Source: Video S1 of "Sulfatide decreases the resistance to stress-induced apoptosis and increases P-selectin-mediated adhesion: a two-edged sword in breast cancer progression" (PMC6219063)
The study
The authors change the amount of sulfatide, a sulfated glycolipid of the cell surface, in human breast cancer cell lines and test effects on cell death, tumour growth and adhesion to selectin-expressing cells and platelets.

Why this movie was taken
It is part of a flow adhesion assay. MDA.SUL cells (MDA-MB-231 cells transduced with the enzyme GAL3ST1 so that they make sulfatide) were stained with CellTracker dye and injected into a parallel plate flow chamber over a confluent monolayer of CHO-Pro5 cells expressing human P-selectin. The dyed cancer cells are the bright spots; the unstained CHO monolayer is the dark background. Single greyscale panel, inverted microscope, 200× field (about 0.2 mm² was used for counting). The related still images were taken at a shear of 1 dyn/cm²; the same shear is likely here but not stated for the file. No clock, scale bar or flow direction is printed; frame interval and playback speed are not given. A companion movie uses CHO cells expressing E-selectin.

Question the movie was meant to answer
How do the sulfatide-expressing cancer cells behave as they pass over a P-selectin-expressing monolayer under flow?

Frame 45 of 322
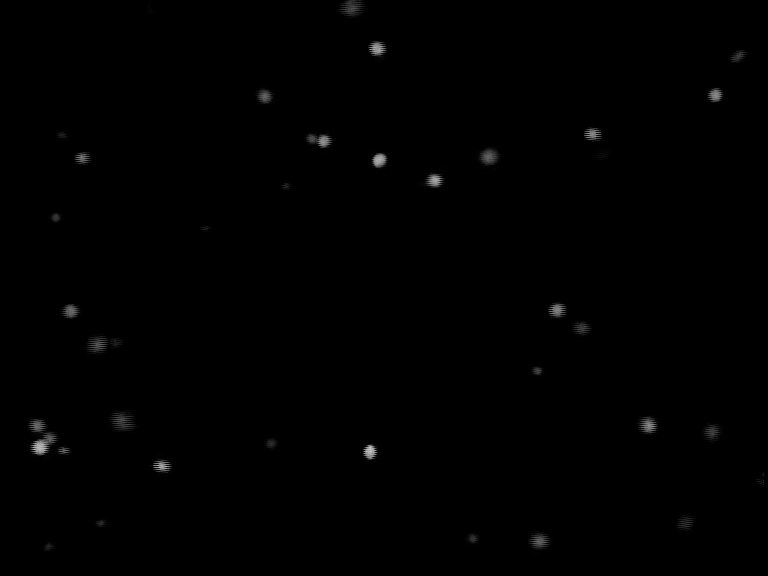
Carcinoma cells in suspension are being carried over a surface that imitates activated endothelium or platelets, and one of them is already braking. The MDA.SUL cells make sulfatide because GAL3ST1 adds a sulfate to the galactose of galactosylceramide, leaving an anionic headgroup in the outer membrane leaflet. The unseen CHO monolayer presents P-selectin, a lectin whose bonds form and break quickly. In leukocytes, such bonds with PSGL-1 capture cells from flow and let them roll: new bonds form at the front of the contact while old ones break under drag at the rear. Sulfatide is a known P-selectin ligand, bound only above a threshold surface density in liposomes (PMC6722823), but it sits close to the membrane, so it may need closer contact than a long mucin does. The assay asks whether these cells pass freely, tether briefly, roll or arrest.

About thirty labelled bodies are scattered, mostly singly, with one small cluster; the faintest may be fragments or weakly stained cells. In the run-up to this frame a bright, sharp cell loses roughly three quarters of its speed over about eight cell diameters, while most others keep moving. Accumulating selectin bonds would brake it like this; settling into slower fluid at the wall could contribute. A small, faint body near the downstream edge has stayed fixed throughout. Other bright cells travel many times faster than the braking one, so brightness alone does not mark cells in bonding contact.

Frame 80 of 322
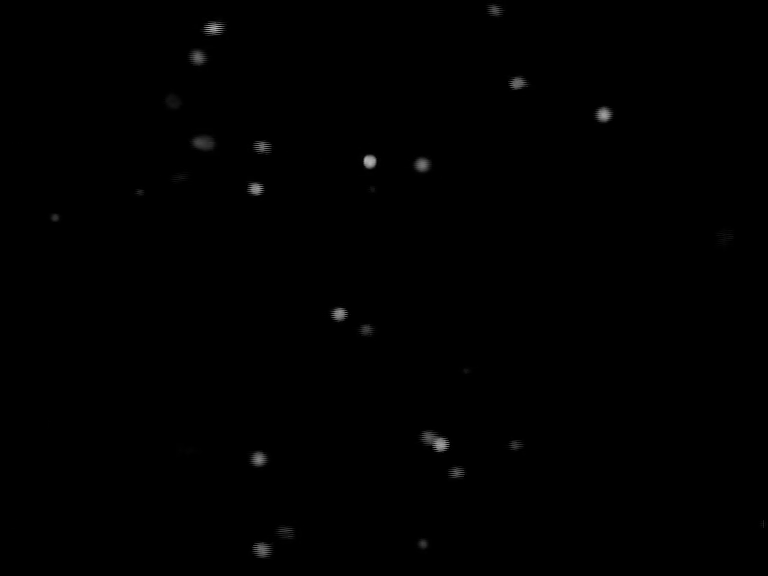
The cancer cells now separate by how strongly the P-selectin surface seems to hold them. Most travel with the stream: one crosses many cell diameters and sweeps past a bright cell that creeps less than one diameter, mostly early, then almost stops under the same flow. That cell has probably formed enough bonds to balance drag. Two other sharp cells advance steadily at about a third of the fast cell's speed, as expected if bonds at the rear break while new ones form in front, although cell rotation is not resolved and slow fluid near the wall would look the same.

A dim cell overtakes a brighter one, fitting faster flow farther from the wall, but another blurred cell moves slowly and sharpens, so blur alone does not mark free cells. The original cluster washes away. Sulfatide is the likely ligand, but MDA-MB-231 cells also carry P-selectin-binding chondroitin sulfate (PMC3218947), and this movie has no sulfatide-negative comparison.

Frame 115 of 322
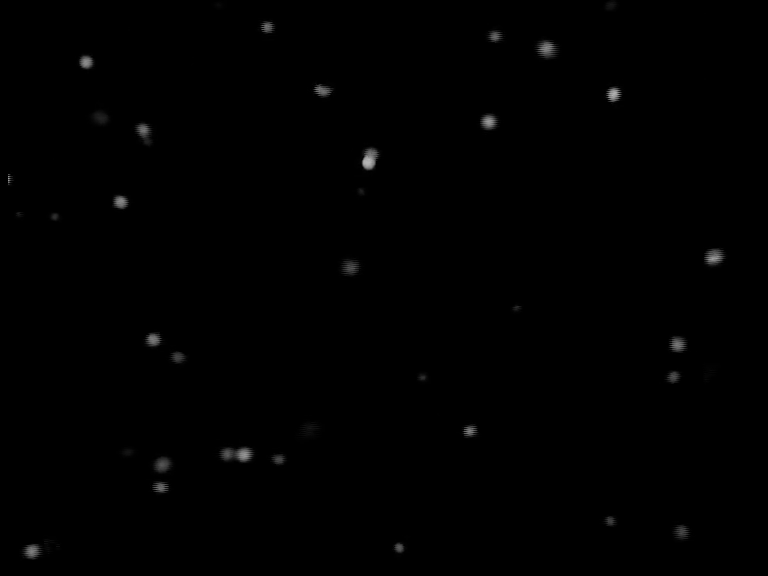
The P-selectin surface holds one carcinoma cell firmly but only slows others. The bright cell that had nearly stopped stays in place throughout, so its bonds withstand the drag. In leukocytes firm arrest usually needs activated integrins. Here many simultaneous lectin bonds may suffice, although non-selectin adhesion is also possible. A small, faint body that was creeping beside it slows almost to rest too, and another near a lateral margin pauses for about ten frames, then moves again, as a brief tether would.

A second cell drifts in from upstream, losing speed before it reaches the held cell, then slips around its side without dislodging it. Early slowing suggests that it was already engaging the monolayer, rather than simply colliding; sheltering in the held cell's wake is another possibility.

Farther upstream, a faint cell covers over twenty diameters at steady speed and sharpens without slowing, so approaching the wall does not ensure capture. By contrast, a cell near the downstream side gradually loses about a third to half its speed, as expected if more bonds form, while another speeds up, perhaps as bonds break. Most cells still pass through; intermediate speeds alone cannot separate rolling from slow flow near the wall.

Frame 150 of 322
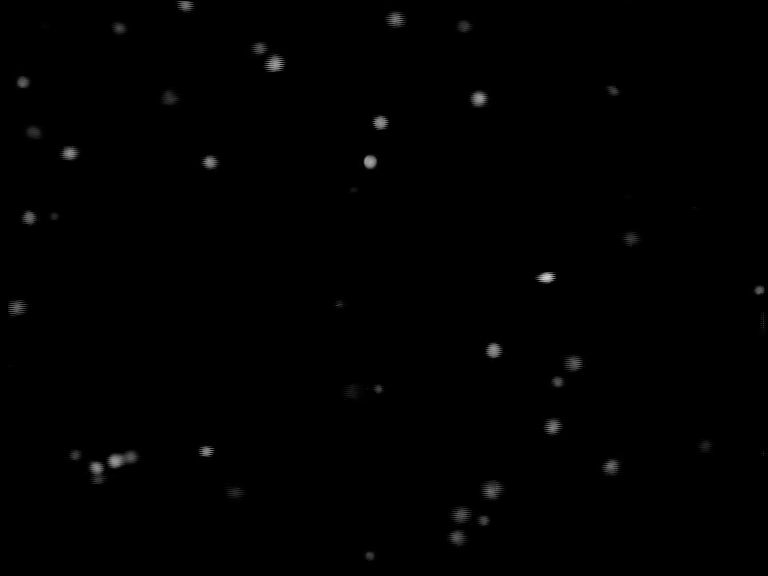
The carcinoma cells continue to slow individually, while sustained arrest stays rare. The held cell does not move, so its bonds still withstand the drag. The cell that slipped past it leaves at about five times its approach speed, travels about ten diameters downstream and then slows again. Any hold near its neighbour was therefore brief; either bonds broke, or sliding around the held cell lifted it into faster fluid from which it is settling back.

Upstream, a sharp cell loses about 40% of its speed, while others keep a steady pace, arguing against a steep general drop in flow. More P-selectin bonds would slow a cell in this way, but so would settling into slower fluid near the wall. Several newly arrived dim cells brighten, probably as they sink toward the focal plane, yet most keep their speed, so nearing the surface does not by itself brake them here.

A bright, elongated cell or doublet turns as it advances. Shear tumbles such bodies even without adhesion, so this is not proof of rolling. Downstream, cells of different speeds converge on a slow cell. Within this group, a dim cell changes from leading its brighter partner to trailing it, probably as a tumbling doublet, although simple overtaking is possible. This gathering need not be a stable cluster.

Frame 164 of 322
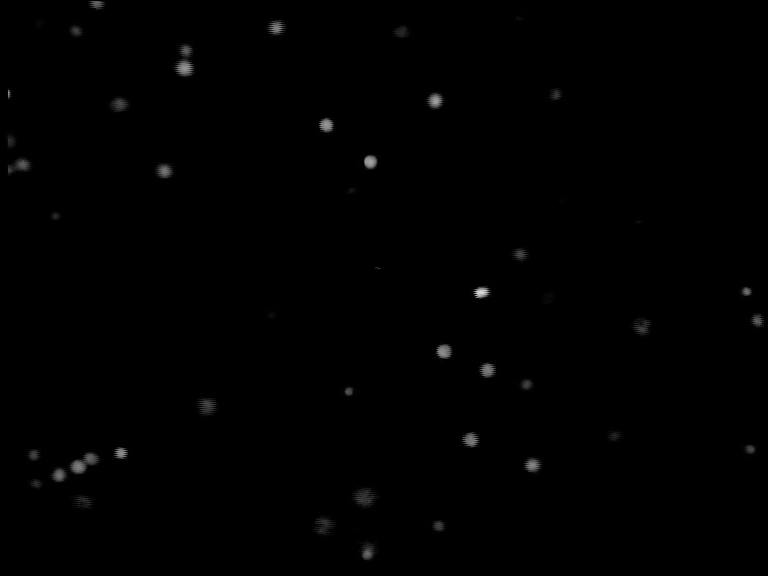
The P-selectin surface still arrests only the same bright carcinoma cell, whose bonds hold without visible slip. A neighbour passes a few diameters to its side at nearly unchanged speed, so the monolayer does not catch every slow cell nearby.

Three small, faint bodies also stay almost in place: one near the downstream edge, one beside the held cell that still creeps slightly, and one near a lateral margin that had been moving and has again nearly stopped. They are perhaps fragments or weakly stained cells, and their small size would help, since drag near a wall rises roughly with the square of radius. The stop-and-go motion of the marginal one is what intermittent selectin bonds would produce.

The elongated body appears to make about half a turn, shortening and brightening as if seen end-on, then lengthening again. It advances steadily about three times as far as slip-free rolling would allow, which favours free tumbling unless it turned unseen.

Downstream, three of the converging cells travel at nearly matched speed while a dim companion pulls ahead. They may be loosely joined, or just sharing the same slow layer; none arrests.

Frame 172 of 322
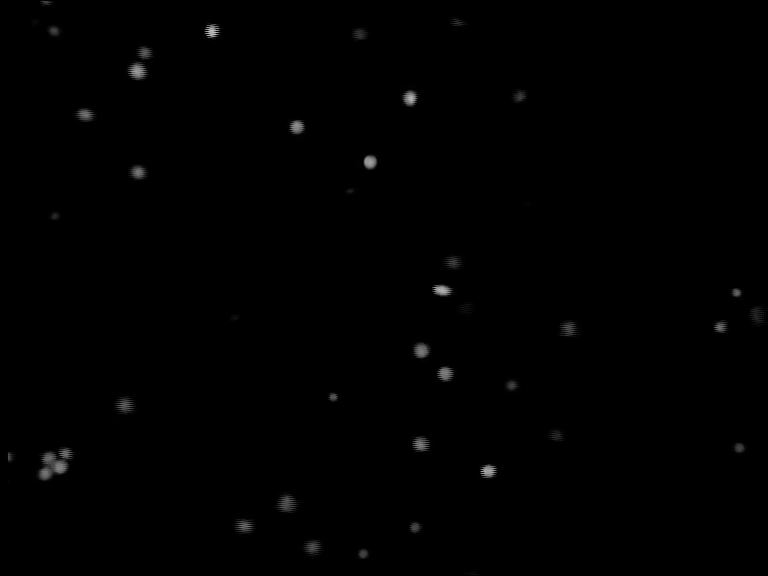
The carcinoma cells continue to meet because they travel at different speeds, and the P-selectin surface captures no new one. The bright held cell and two faint held bodies stay put.

Near the downstream side, four cells close into a compact group: the front cell advances about one diameter, while the rearmost covers nearly four without slowing. This looks like catching up rather than joint arrest. Within the group, a dim cell moves from behind its brighter neighbour to ahead of it, ending at a similar spacing. Shear would turn a joined doublet this way, its upper cell carried forward, but simple overtaking would look much the same.

Elsewhere, a blurred cell leaves a small, sharp body that only creeps, suggesting that they overlapped at different heights. Several other small bodies also creep. Weak bonding could explain this, but so could size: a small body near the wall sits in slower fluid, so low speed alone does not demonstrate selectin binding.

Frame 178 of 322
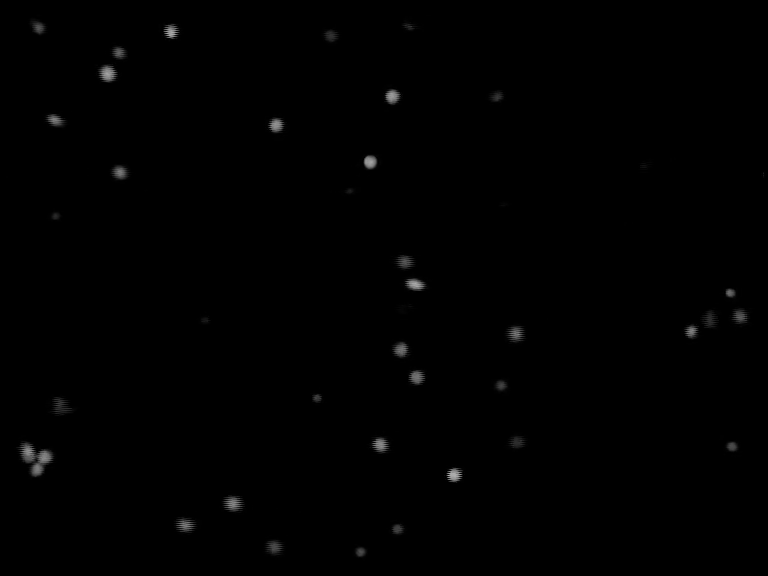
The P-selectin surface may be gripping this small cell group unevenly. Near the downstream side, the slowest cell advances only about half a diameter while two neighbours swing around it by roughly 40 degrees, all three staying about one diameter apart. Uniform flow would carry such a trio forward without turning it this way. A drag imbalance could pivot it if the slow cell has more selectin bonds than its partners, although the two faster cells could simply be deflecting around it. My earlier reading as mere catching up is therefore less secure.

The fourth, dimmer cell advances steadily and comes to overlap a member of the trio, probably at a greater height and without firm attachment. Similarly, a dim cell overtakes the elongated body, which stays long and tilts slightly.

The firmly held cell and two faint bodies still do not move, and no passing cell newly arrests. Arrest therefore remains rare, whether or not contact helps cells linger.

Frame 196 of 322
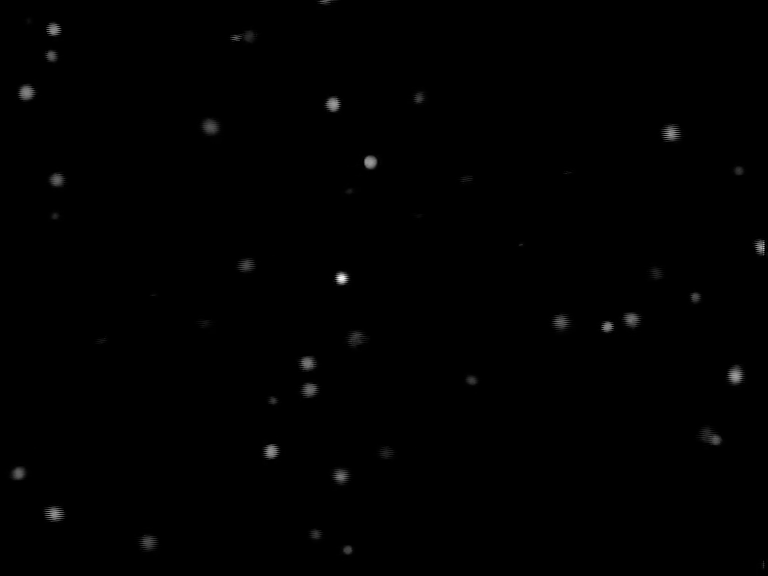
The P-selectin surface seems to be retaining one member of the downstream group while its companions pass on. The slowest cell nearly stops midway through the interval, then creeps slightly, about one diameter in all, as its partners leave the field. Sustained cell–cell adhesion should have pulled them along together, so their separation strengthens the idea that this cell has more bonds to the monolayer. Brief bond formation and rupture could explain the pause and creep, although non-selectin contacts remain possible.

The elongated body again turns end-on, becoming compact and very bright, probably because its dye lies along the viewing axis. It slows only slightly and keeps advancing, which still fits shear tumbling better than arrest.

Upstream, a dim cell overlaps and then overtakes a sharp, slower cell without stopping; they were probably at different heights. The original held cell and two faint bodies remain in place, so durable capture is still uncommon.

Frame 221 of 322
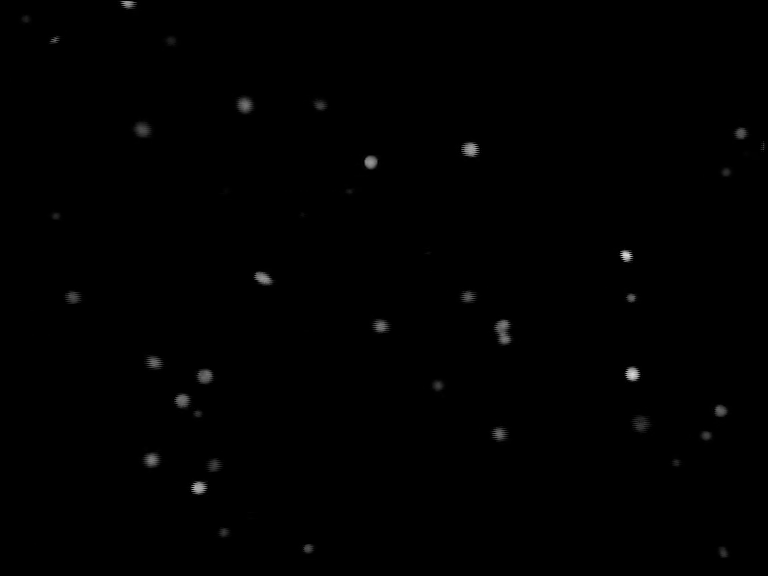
The carcinoma cells now slow almost together, so a partial fall in perfusion, rather than new P-selectin binding, probably explains most of the change. Nearly every tracked cell, fast or slow, loses speed, typically about a quarter. Two small bodies near the upstream edge lose roughly two thirds and almost stop, more than this shared fall explains, so weak bonds or close wall contact may add to it. The small marginal body does the opposite: it more than doubles its speed against the trend, as expected if its last bonds broke or it lifted from the wall.

The downstream cell I thought was being retained moves out of the field soon after its near-stop, so its hold was transient. The original held cell and two faint bodies still do not move, and no new cell firmly arrests.

Upstream, a cell catches a smaller, slower one, and the pair then advances together more slowly while turning by nearly a right angle. A joined doublet would pivot like this if the slower cell met more drag or bonding, though the faster cell may simply be passing around it.

The elongated body lengthens again, then swings its long axis across the stream while advancing. Tumbling in shear can do this without adhesion.

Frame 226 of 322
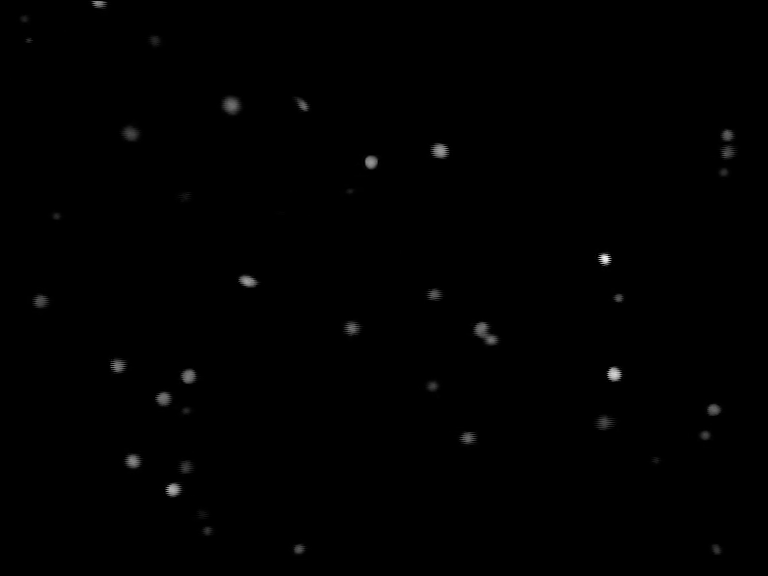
The P-selectin surface sorts these carcinoma cells by individual contact, while flow continues past them. The held cell and two faint bodies stay fixed as fast cells move two to three diameters at a steady pace, so perfusion has not stopped, and others advance only about one.

A small body near the upstream edge also remains almost still while its larger neighbour creeps about half a diameter. It entered from upstream some 75 frames ago and has slowed gradually to about a sixth of its peak speed, well beyond the shared slowing, so it was braked here rather than stuck from the start. Selectin bonds could hold it, but low drag on a small body would help.

The touching pair pivots another 30 degrees or so, its larger member moving ahead of the slower one. Their centres separate slightly, so I now lean toward one cell slipping around a neighbour with more drag or bonding, though a loosely joined doublet is still possible.

Downstream of the held cell, a compact body becomes a thin, slanted one while advancing, probably a flattened cell or fragment tumbling in shear rather than a cell stretched by adhesion.

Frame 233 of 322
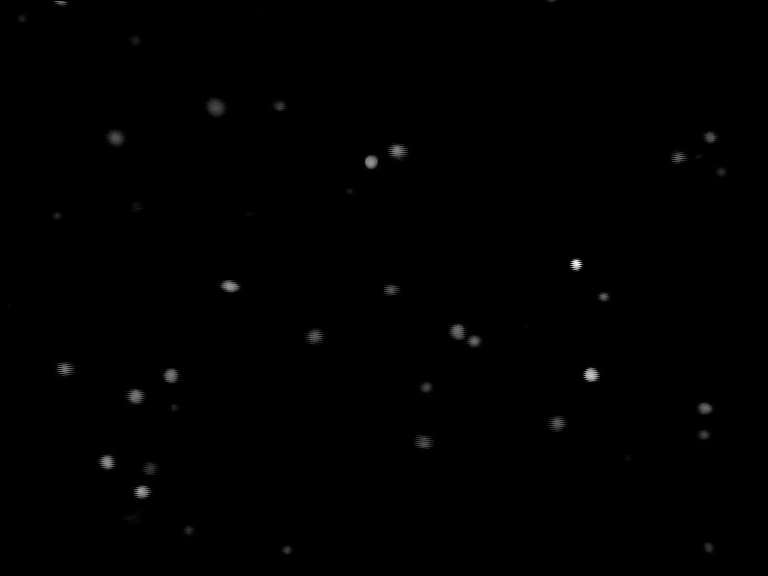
The flow keeps separating cells that had looked associated, so contact between carcinoma cells seems mostly passing. The pivoting pair now opens: its larger member advances about one and a half diameters, its smaller neighbour about one, and the gap between centres grows by nearly half. That favours my view that one cell slipped around a slower one, though weak cell–cell bonds could have stretched or broken.

Near the upstream edge, a cell lined up with two others pulls about three diameters ahead of them, while one small companion barely moves. It was probably higher in the stream and never bound there.

The held cell and two faint bodies remain fixed. A fast cell closes on the held cell from upstream without slowing, so neither P-selectin nor its neighbour is detectably retarding it yet.

The thin, slanted body becomes compact again while still advancing, which supports tumbling over stretching by adhesion. No new arrest appears.

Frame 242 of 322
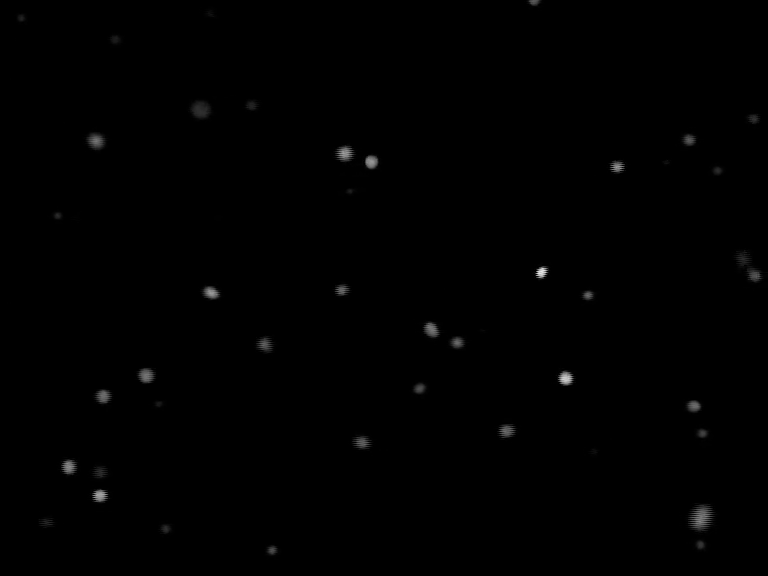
The held carcinoma cell does not help capture the next arrival, even at close range. The fast cell approaching from upstream partly overlaps it in projection, then passes about two diameters beyond at nearly constant speed and with little deflection, leaving the held cell in place. The passing cell probably travels slightly higher, too briefly within reach of P-selectin for its short membrane sulfatide to form enough bonds. The two faint bodies also stay fixed.

A large, blurred, elongated body, probably a clump of two or more cells, enters from upstream and moves faster than most single cells. A clump reaches farther into fast flow and feels more drag, so its size alone does not favour arrest.

The separating pair opens by nearly half again, as its larger member keeps outrunning the smaller, so any adhesion between them was weak. The thin body seen earlier stays compact and dims. Another, brighter body farther upstream goes from compact to slanted over about two and a half diameters, again consistent with shear tumbling. No new arrest appears.

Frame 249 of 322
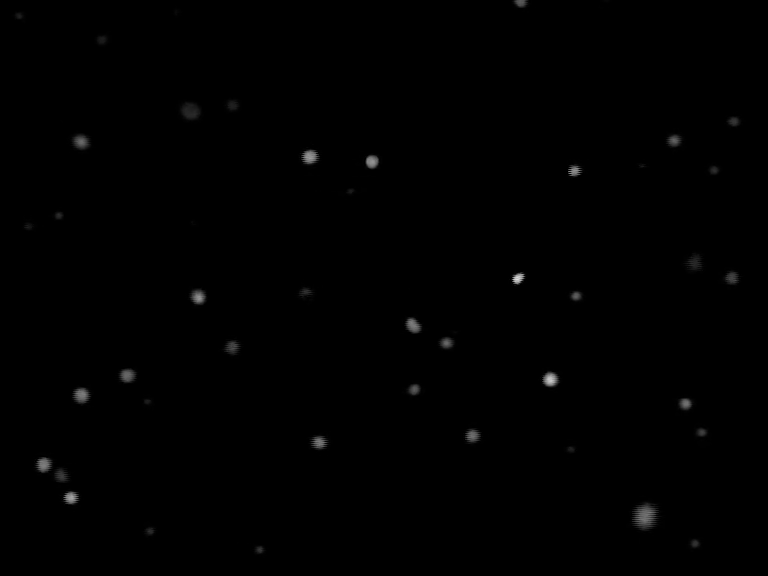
The P-selectin surface makes no new firm arrest, and the fastest bodies still pass without detectable capture. The clump crosses about two and a half of its own widths at fairly steady speed, becoming rounder as it probably turns. It leaves behind a small body that advances only slightly, as expected if the clump rides higher in the stream. Near the downstream edge, a dim cell slips past one of two brighter, slower cells and closes on the other without stopping, so crowding does not help tether it.

The held cell and two faint bodies stay fixed. The small upstream body noted earlier also remains almost still while its larger neighbour creeps about half a diameter; a few weak bonds or low drag would both explain this.

The pair opens by nearly another third, so it is no longer a joined unit. Farther downstream, an elongated cell becomes round while advancing about one diameter. That is near the advance expected for a slip-free quarter turn, so rolling is possible, but slow tumbling near the wall fits as well.

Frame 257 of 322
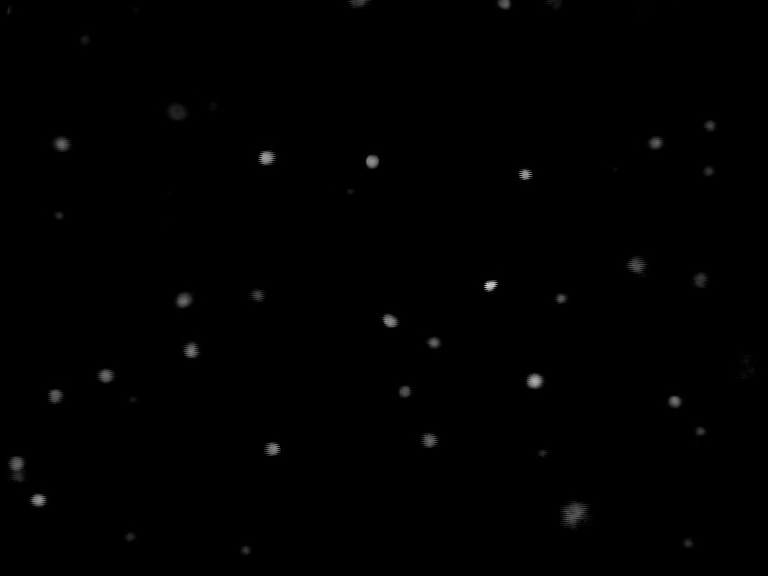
The P-selectin surface still adds no firm arrest, even though several carcinoma cells probably sink toward its reach. Three dim cells become brighter or clearer while advancing at steady speed, so they have probably settled closer to the monolayer without forming enough bonds to brake them. For a short, membrane-hugging ligand such as sulfatide, being near the wall may not be enough.

The clump crosses nearly three of its own widths at unchanged speed and turns from smooth and compact to lobed, which strengthens the view that it contains several cells. Its larger drag would oppose capture.

The cell that overlapped the held one keeps moving downstream. The held cell, two faint bodies and, nearly, the small upstream body stay put. Near the downstream edge, the dim cell draws level with the second of its brighter neighbours and touches or overlaps it, still moving faster, so the contact has not held it.

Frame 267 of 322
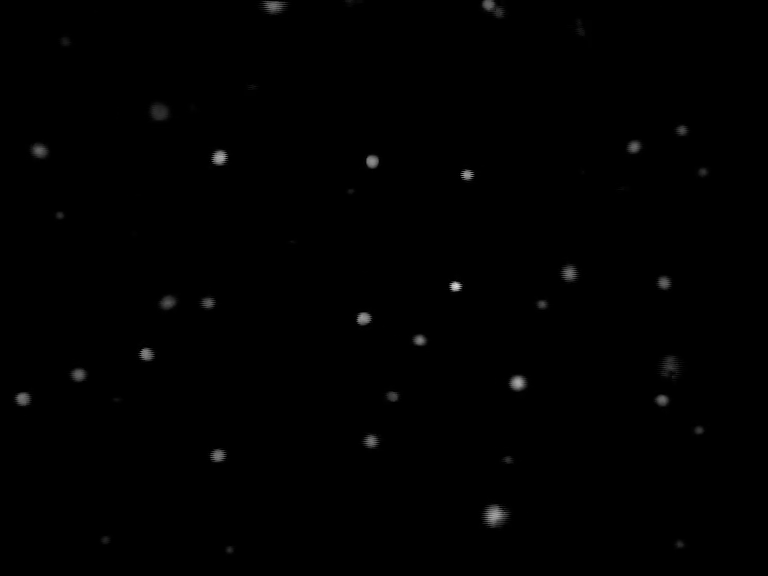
The P-selectin surface still makes no new arrest, and the fastest traffic is large. The first clump crosses about three of its own widths at nearly steady speed while becoming compact and much brighter, so turning or settling into focus has not yet led to braking. A second dim, lobed body, probably another clump, enters from upstream at a similar speed and comes level with a creeping single cell.

Two smaller elongated cells become rounder while advancing several times, or at least twice, the distance of a slip-free quarter turn. That favours tumbling over rolling, unless they made extra turns unseen.

At one lateral margin, a dim cell catches a slow, brighter one until they touch or overlap, with no capture shown. The downstream pair leaves the field almost together, so their contact gave no lasting hold. The held cell and two faint bodies stay fixed, and the small upstream body barely shifts; drag has not broken these rare attachments.

